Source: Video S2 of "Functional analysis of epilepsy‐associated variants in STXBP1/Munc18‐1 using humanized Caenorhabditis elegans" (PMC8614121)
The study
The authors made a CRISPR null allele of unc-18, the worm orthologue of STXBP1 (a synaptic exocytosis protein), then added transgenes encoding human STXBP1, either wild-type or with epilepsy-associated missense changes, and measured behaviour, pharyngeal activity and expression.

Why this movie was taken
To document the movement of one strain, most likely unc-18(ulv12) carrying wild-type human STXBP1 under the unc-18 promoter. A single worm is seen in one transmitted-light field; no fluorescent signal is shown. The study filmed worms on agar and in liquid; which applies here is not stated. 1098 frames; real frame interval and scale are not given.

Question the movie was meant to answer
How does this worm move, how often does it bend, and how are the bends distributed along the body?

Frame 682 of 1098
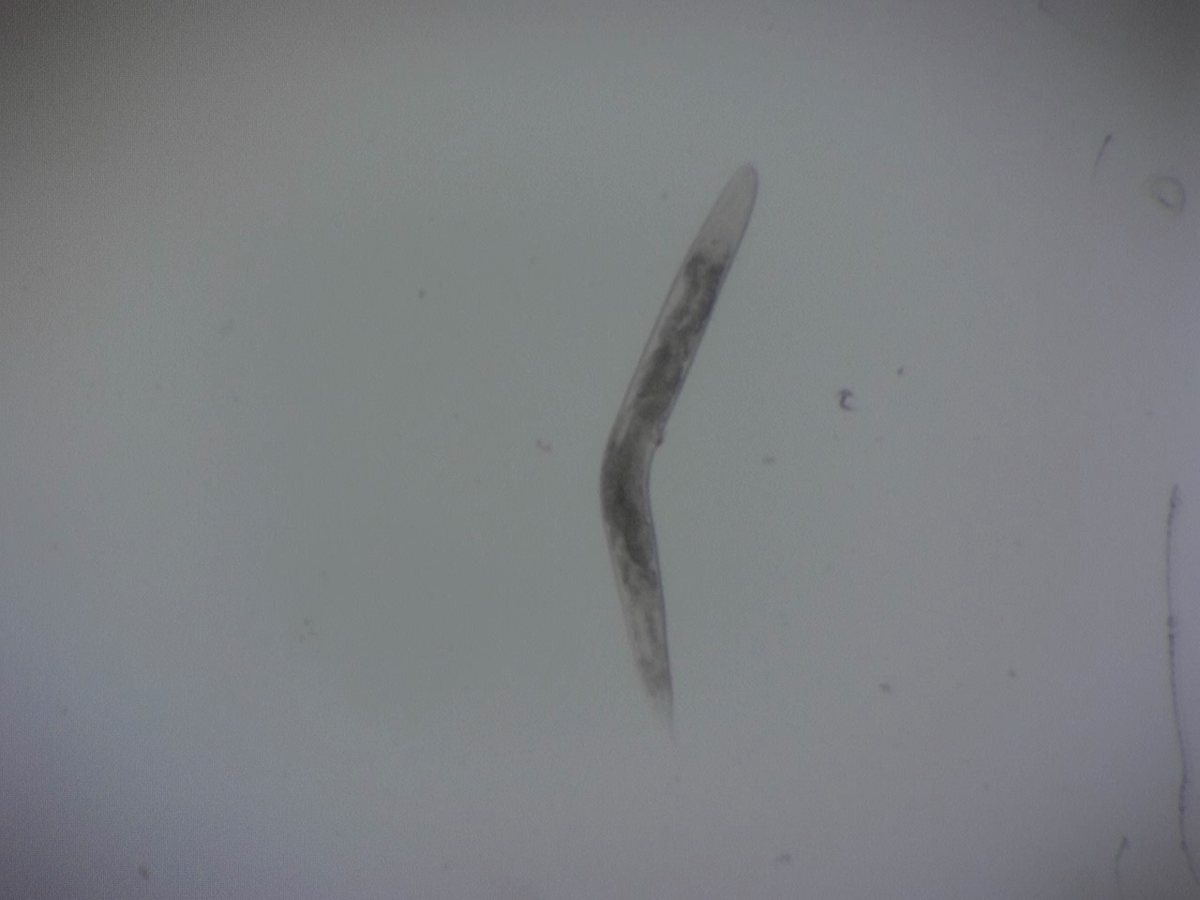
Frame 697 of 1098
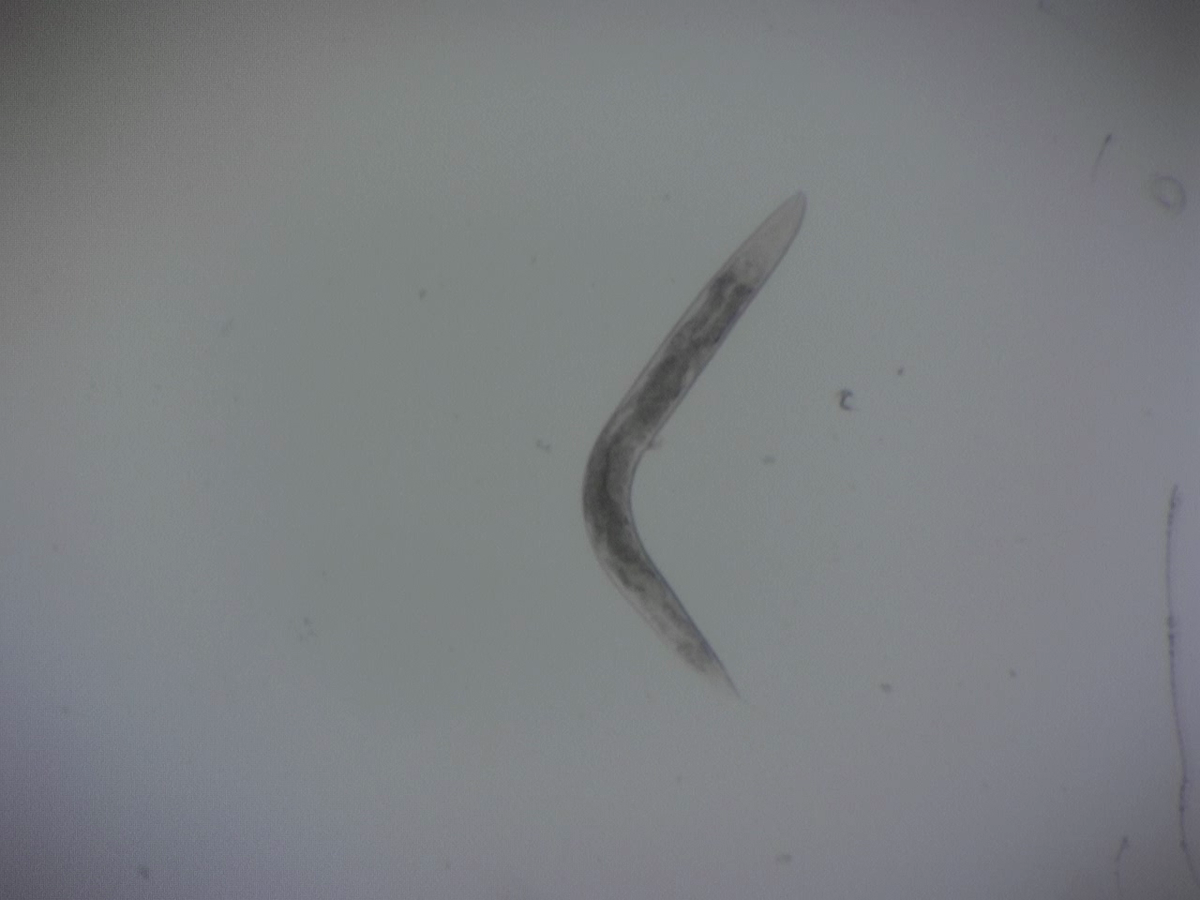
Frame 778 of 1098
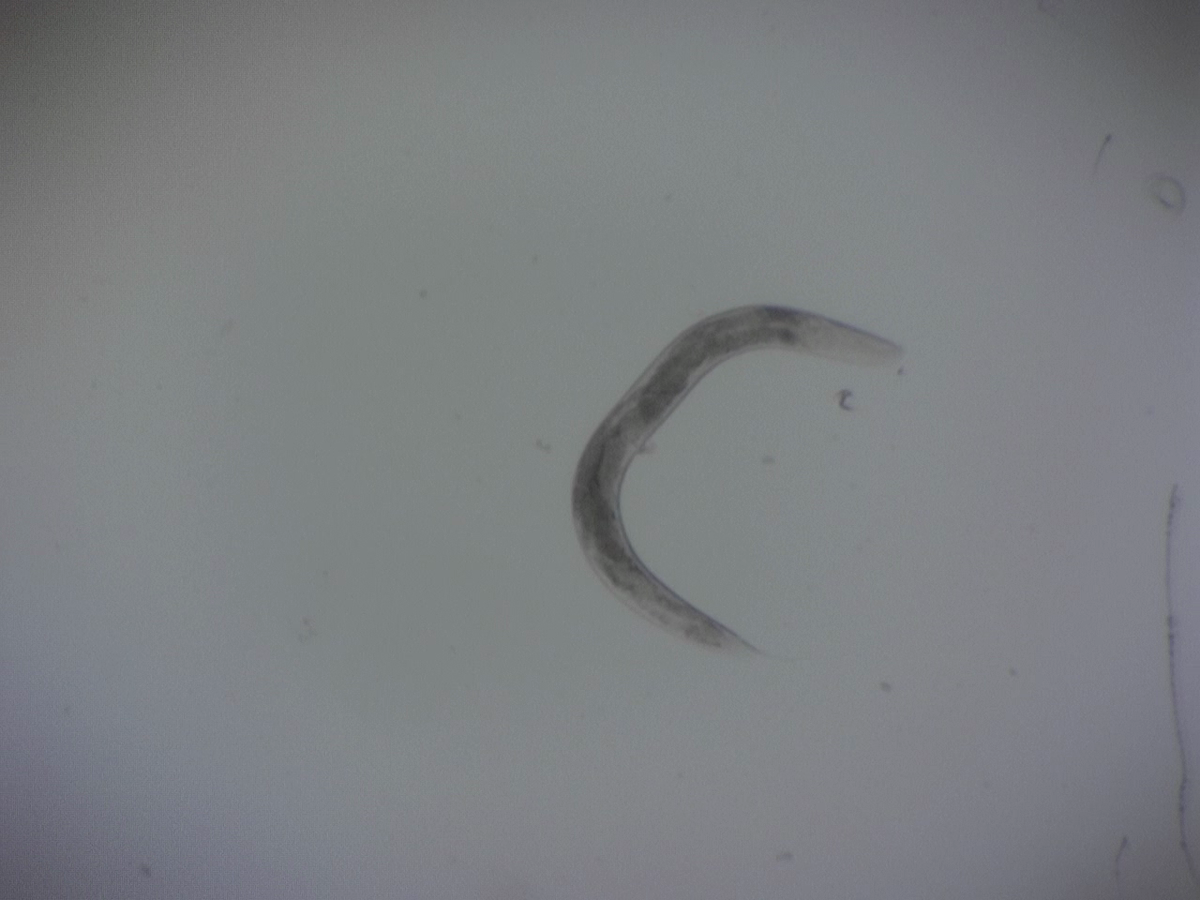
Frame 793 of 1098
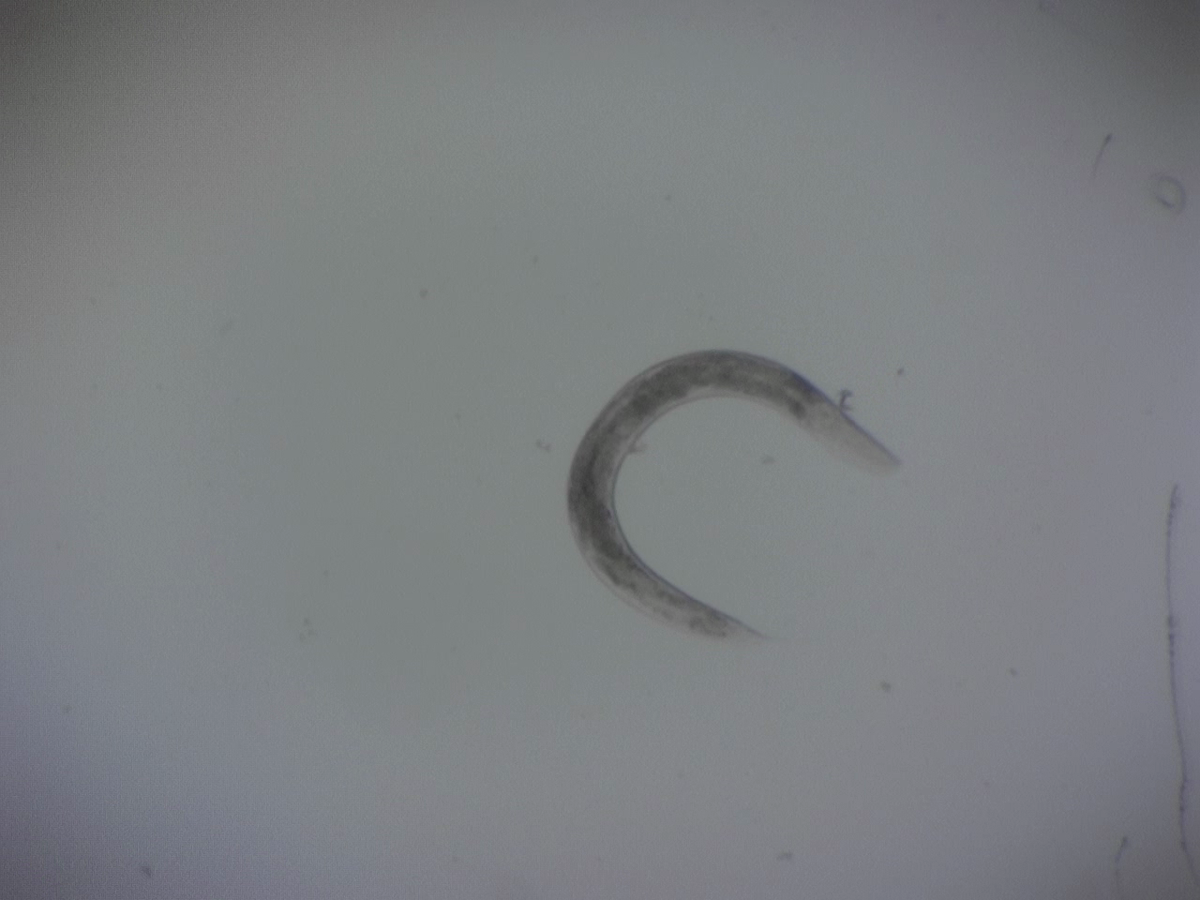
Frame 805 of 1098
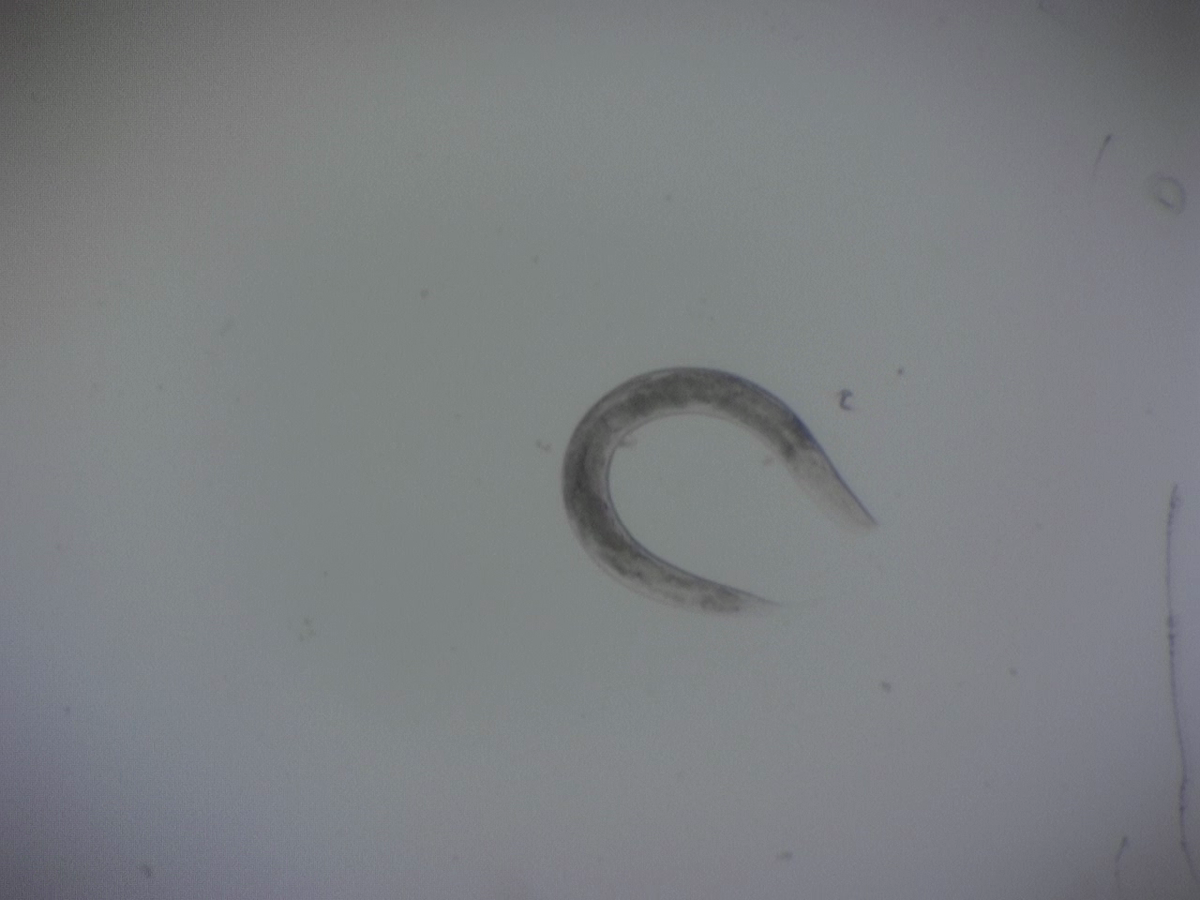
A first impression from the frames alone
The stroke starts at mid-body, and the neck adds its own head-to-tail bend later. Seen: between 658 and 682 the straight body folds just behind the projection while head and neck stay nearly straight. That bend deepens through 697–720. Only around 751 does the head curl to the same side, and this second bend travels back to merge with the first by 793–805. The first stroke fits the same order (frames 1, 13, 28), but its onset precedes the movie. Known: forward waves normally start at the head, and cord circuits can generate bends when the head is silenced (PMC5780042, cited in the notes). Inference: when release is poor, the bend may start where the cord first reaches threshold, so a hidden mid-body generator leads and the head joins late. A fixed local stiffness or tone asymmetry is an alternative.

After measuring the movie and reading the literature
Worm's middle bends first, head joins later
In two of two strokes by one nearly motionless worm the middle of the body was bent before the head (the start of only one stroke was filmed), and the film is probably of a rescued worm in a convulsant drug rather than a worm with poor transmitter release.

Forward bends in worms normally begin at the head and run back. In this movie the trunk is ahead of the head in two of two strokes by one worm; the start of only one is filmed. No cause was tested: that needs calcium imaging, head silencing, more worms and untreated worms starting from rest in liquid.

What is seen. After hundreds of frames lying straight, the worm folds just behind mid-body. Curvature at 0.50-0.68 of body length departs from rest at frames 673-677 and the fold spreads tailward, reaching 0.8 by 705. At frame 697 the trunk has turned 71 degrees and the front 0.5. The front turns slightly from about 721 and sharply at about 741; that bend then runs from 0.09 to 0.42 of body length by 793 and merges. No head precursor was found: head-angle noise before the fold is 0.5 degrees, with one nose-segment blip at 653 inside noise. Raw frames agree. At frame 1 the trunk is already bent 55 degrees and the front 8, so the first stroke has the same order.

Two crawling movies show head-to-tail waves, two of two, so the method sees the normal case, but they are not matched controls. None of five opened movies repeats the pattern; only three could be measured, and trunk tracking in s003 failed.

What the movie probably is. The main file matches s001 and s003 in format and setting. Those worms repeatedly extend and retract the head along the body axis (38 events in 645 frames; 21 in 258); the main worm does so three times in 1097, all inside strokes. The laboratory defines the PTZ convulsion this way, and the paper lists three PTZ videos, two with bobs and wild-type rescue without. The likeliest identity, inferred at about 70%, is the rescued worm in PTZ, with coiled s006 as the null. No caption proves it, and near-immobility is also what the paper reports for the null.

That weakens the reader's cause, poor release. A trunk circuit able to bend alone is the best explanation, about 55%: trunk and tail undulate independently when the head is silenced, and in unc-49 (PMC5780042). Reduced inhibition is a candidate only if PTZ was present. A fixed one-sided bias fits the repeated side and site, though the body lies straight between strokes. Posture cannot exclude head activity too weak to bend the neck.

The paper's text passages, Figures 2 and 4 and the supplement count bends, thrashes and head bobs and say nothing found on where bends begin. What is left as new is single strokes from rest, trunk first, in one worm: a small new case of a known kind.

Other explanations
1. Fixed mechanical or tonic asymmetry (about 25%): for, same side and site, 2 of 2 strokes, next to the projection (possibly the vulva); against, body straight between strokes (mid about -1 deg), so a trigger is still required.
2. Low evoked release in an unc-18 null, the reader's cause (about 15-20%, a question of condition, compatible with trunk-first drive): for, near-immobility, null about 1 thrash/min; against, s006 looks more like the null and main matches the PTZ set.
3. Small head bend started it (about 5%): against, noise 0.5 deg and no excursion; neural activity below that is not excluded.
4. Passive push by fluid or contact (under 5%): against, debris and background shift at most 0.25 px, nothing touches the worm.
5. Tracking, drift or splice artefact (under 3%): against, raw frames show it, tracked length 300 +/- 10 px; the same kind of tracking resolves head-led waves. Dropped frames would not reverse the order.
6. Egg-laying or withdrawal reflex: no egg seen, not tested.

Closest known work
Nearest opened: PMC5780042 (passages). Same: mid-body and tail circuits undulate apart from the head when head or neck is silenced, also in unc-49, including before any neck inhibition in an unc-49 animal. Differs, and all that is left as new: single strokes from rest, trunk first, head wave recruited late, without any imposed silencing, in one worm.
PMC6200019 (opened in passages): same laboratory's liquid PTZ assay, head bobs and paralysed posterior, N2 does not convulse; no trunk-first bend found described.
PMC7986531 (opened in passages): GABA transmission mutants undulate slowly and shrink; no head-versus-trunk onset order found.
PMC2834598 (abstract only): episodic swimming and quiescence in liquid; could explain the pause, not the order.
PMC11074783 (abstract only): Munc18-1 variants and PTZ convulsions.

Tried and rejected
S001 tracking first included a tail shadow, redone. s003 trunk tracking failed through contact with debris and an egg; only head-tip motion used. A control run returned nothing and was rerun. Head precursor sought, not found. Lag results against a simple picture: s001 gave posterior slightly ahead (0.45 to 0.70, lag -5 steps, r 0.89) and no relation at 0.20 to 0.45 (r -0.04), reflecting slow posture drift in a nearly still worm, so it is neither a repeat nor a head-led control; s003 values (r 0.45, -0.3) are unreliable; the s005 lags sit at the edge of the searched range (+12), so their sign and not size is used. Bob counts depend on a prominence threshold (0.8% of length), on tracked lengths inflated in s001, and on imperfect tracking in s003. Time in seconds not used. Agar controls begin in ongoing crawling and are not matched.

